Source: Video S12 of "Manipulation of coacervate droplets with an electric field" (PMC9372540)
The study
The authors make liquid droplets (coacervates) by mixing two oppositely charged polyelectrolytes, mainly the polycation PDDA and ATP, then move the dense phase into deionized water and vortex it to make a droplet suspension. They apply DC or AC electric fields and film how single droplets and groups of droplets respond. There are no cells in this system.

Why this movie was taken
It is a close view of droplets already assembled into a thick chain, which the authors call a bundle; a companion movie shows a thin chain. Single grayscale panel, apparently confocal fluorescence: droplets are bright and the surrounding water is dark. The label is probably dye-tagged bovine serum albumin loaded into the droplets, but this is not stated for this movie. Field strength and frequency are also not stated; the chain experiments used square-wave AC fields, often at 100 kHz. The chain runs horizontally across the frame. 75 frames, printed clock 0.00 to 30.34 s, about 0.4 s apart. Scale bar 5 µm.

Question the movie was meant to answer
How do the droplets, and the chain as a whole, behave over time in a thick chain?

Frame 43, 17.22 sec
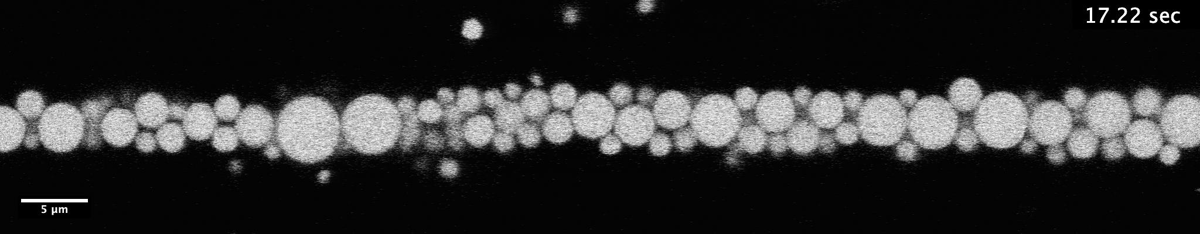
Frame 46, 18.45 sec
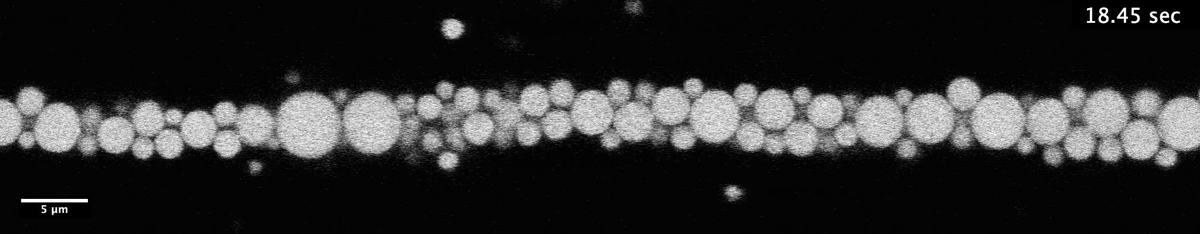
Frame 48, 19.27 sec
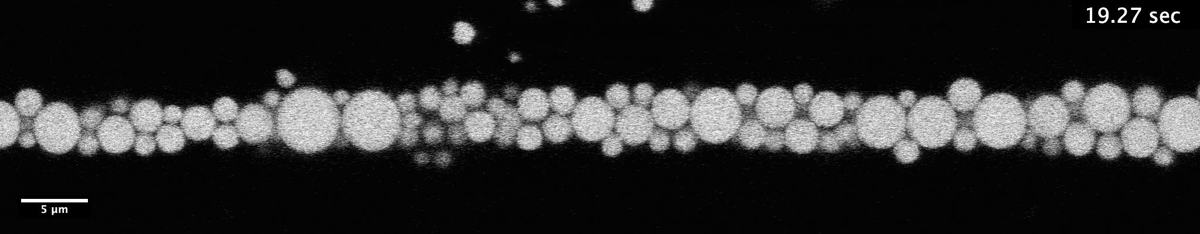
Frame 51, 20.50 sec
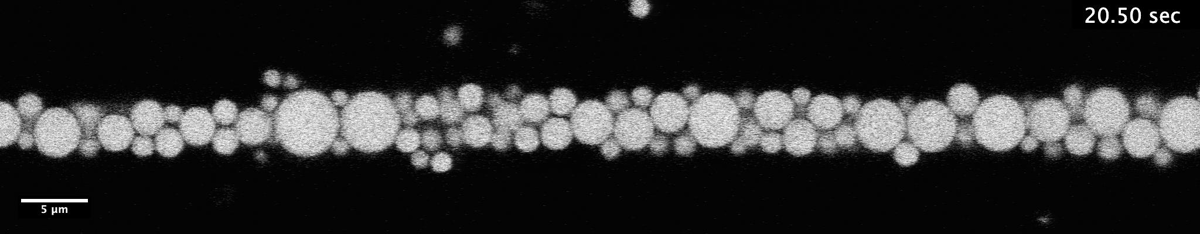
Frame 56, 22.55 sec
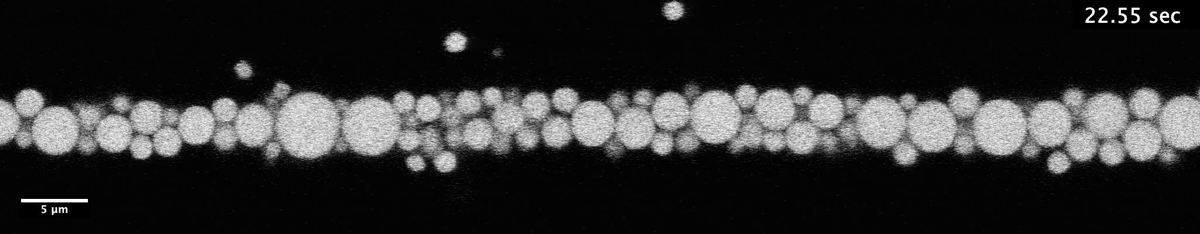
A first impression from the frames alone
Droplets that leave the bundle seem to stall about 2 to 3 µm out instead of diffusing away. Three departures, compared across the sheets, end at a similar distance. The droplet that detaches below, right of the crowded stretch (17.22 to 18.45 s), moves about 2.5 µm outward and is at the same distance at 18.86 s. The tiny droplet leaving the upper edge above the crowded stretch at 17.22 s is followed by a tiny droplet about 2.5 to 3 µm above the edge in nearly every sampled frame from 18.86 to 25.83 s, probably the same one. The droplet that eases off the right-hand large pair from 24.19 s, which my notes called nearly vanished, is still there from 26.65 to 30.34 s, again roughly 2 to 3 µm out, and is sharp at the end. Inference: there may be a weak stand-off position set by short-range side-by-side repulsion plus something that limits escape, such as AC-driven recirculating flow, attraction to the chain from another depth, or confinement near a wall. Dipole forces from a long chain fade quickly sideways, so they do not easily explain a hold at this range. Three cases could be coincidence.

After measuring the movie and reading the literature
No fixed hovering distance beside the droplet bundle
Two tiny droplets did linger 2 to 3 micrometres from a thick chain of liquid droplets, but tracking the loose droplets in this one movie shows no special distance where they stop, and several pass through that zone.

The first reader proposed that droplets leaving a thick coacervate bundle stall 2-3 um from it. I checked the three named cases, then all trackable loose droplets in this one 75-frame movie. Cause could not be tested: there is no depth, tracer, field series or matched thin-chain movie.

Two of three cases hold as descriptions. The droplet below moves out for three frames, repeats its distance once (2.95, 2.93 um) while dimming, and vanishes from the slice. The tiny droplet above stays at 1.8-3.7 um over frames 44-64, with gaps and a second droplet nearby late on. The droplet at the right-hand pair eases out to 2.4 um and stays at 1.6-2.4 um to the end.

The step to a preferred distance fails. In 471 detections there is no density peak at 2-3 um. Of 25 tracks, 12 enter that zone, and 11 of those 12 stay no more than 5 linked frames without a break. Steps there have no net direction (-0.056 +/- 0.086 um, n=37). The restoring slope is -0.081 over 15 tracks; simulations with the same track lengths give -0.49 to -0.20 for a trap and -0.17 to +0.15 for free motion. Droplets under 1 um give -0.118, also outside the trap range (-0.56 to -0.17), and +0.033 without the two chosen cases. Seventeen tracks spread as reflecting diffusion predicts (P=0.20). One droplet crosses the zone inward to the bundle, another outward.

Some results lean the other way. The tiny droplet's radial MSD is flat. At the pooled diffusion coefficient, staying inside its observed range has P=0.016, and 0.006 for the other, though those ranges were chosen afterwards. Bootstraps by track are wide (-0.42 to +0.14 for small droplets). Several droplets diffuse more slowly than bulk water predicts for their size, so drag from a wall or neighbour is possible. There is an outward bias within 1 um of the bundle, which may be near repulsion, contact or selection.

Wandering in a thin slice and a 6-7 um strip remains the simplest account (inference). S6's first frame shows no 2-3 um shell but is a weak test.

The paper uses S12 only for reduced fluctuations. Figs. 4, 5, S14 and S16 show no stand-off; the supplement gives only the repulsion and attraction that might build one. The nearest independent paper opened, PMC4555105, concerns chain clusters, not free particles beside a chain. Nothing new is established.

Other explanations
1) Weak lateral stand-off, perhaps for the smallest droplets only: about 6%. For: B's flat MSD; C's spread has P=0.09 at the 0.45 um2/s near its bulk value; side-by-side dipoles repel while far chain members attract (SI). Against: slopes above lie outside the simulated trap range, including for small droplets; no density peak; zone crossed.
2) Local drag or tethering (wall or out-of-plane neighbour), mainly C: about 8%. For: C's D is 0.11 at a diameter of about 0.9 um. Against: depth unknown; untested.
3) Recirculating flow: about 3%. The paper infers convection within and around droplets and shows it inside them at 100 mHz (S13 legend). No tracer here; S12 frequency unstated; untested.
4) Different droplets seen in turn: possible in B, which has gaps; unlikely for C, followed in every frame 59-75, though faintly in some.
5) Axial confinement: pooled axial MSD bends (1.06 um2 at 3.3 s, 1.83 at 8.2 s), but per-track P=0.29.
6) Drift or splicing: no sign.

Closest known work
PMC9372540 (source; opened): same system, with side-by-side repulsion, bundling and faster Brownian motion of small droplets; no stand-off distance and no tracking of free droplets beside a bundle.
PMC4555105 (passages opened; nearest independent paper): dipolar Brownian colloids in a field by confocal microscopy, with chain clusters and diffusion lowered to about 0.6 D0. Differs: hard spheres, no position of a free particle relative to a chain.
PMC12150014 (abstract only): active dipolar colloids in 3D; no such hold in the abstract.
PMC11820698 (abstract only): simulated barrier and stationary point for a colloid entering a dipolar brush; different geometry.
Left as new: nothing established; only an unproved possibility from two droplets.

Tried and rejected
Re-following B by brightest nearby peak failed: it jumped to the bundle edge and a larger droplet. An earlier power estimate used independent steps (99%); a check replaces it with matched track lengths. Steps are biased outward at 0-1 um (+0.176 +/- 0.073) and inward at 6-7 um (-0.165 +/- 0.045); the latter is expected at the window edge, the former could be contact, selection or near repulsion. S6: frame 1 density x1000 is 1.0, 4.9, 2.4, 1.3, 1.2, 1.2, 3.1 for 0-1 up to 6-8 um; the small 1-2 um excess (4 objects) is not at 2-3 um and may be droplets just outside the mask. S8 is crowded with a DC bias; S7 and S9 have no suitable bundle view.

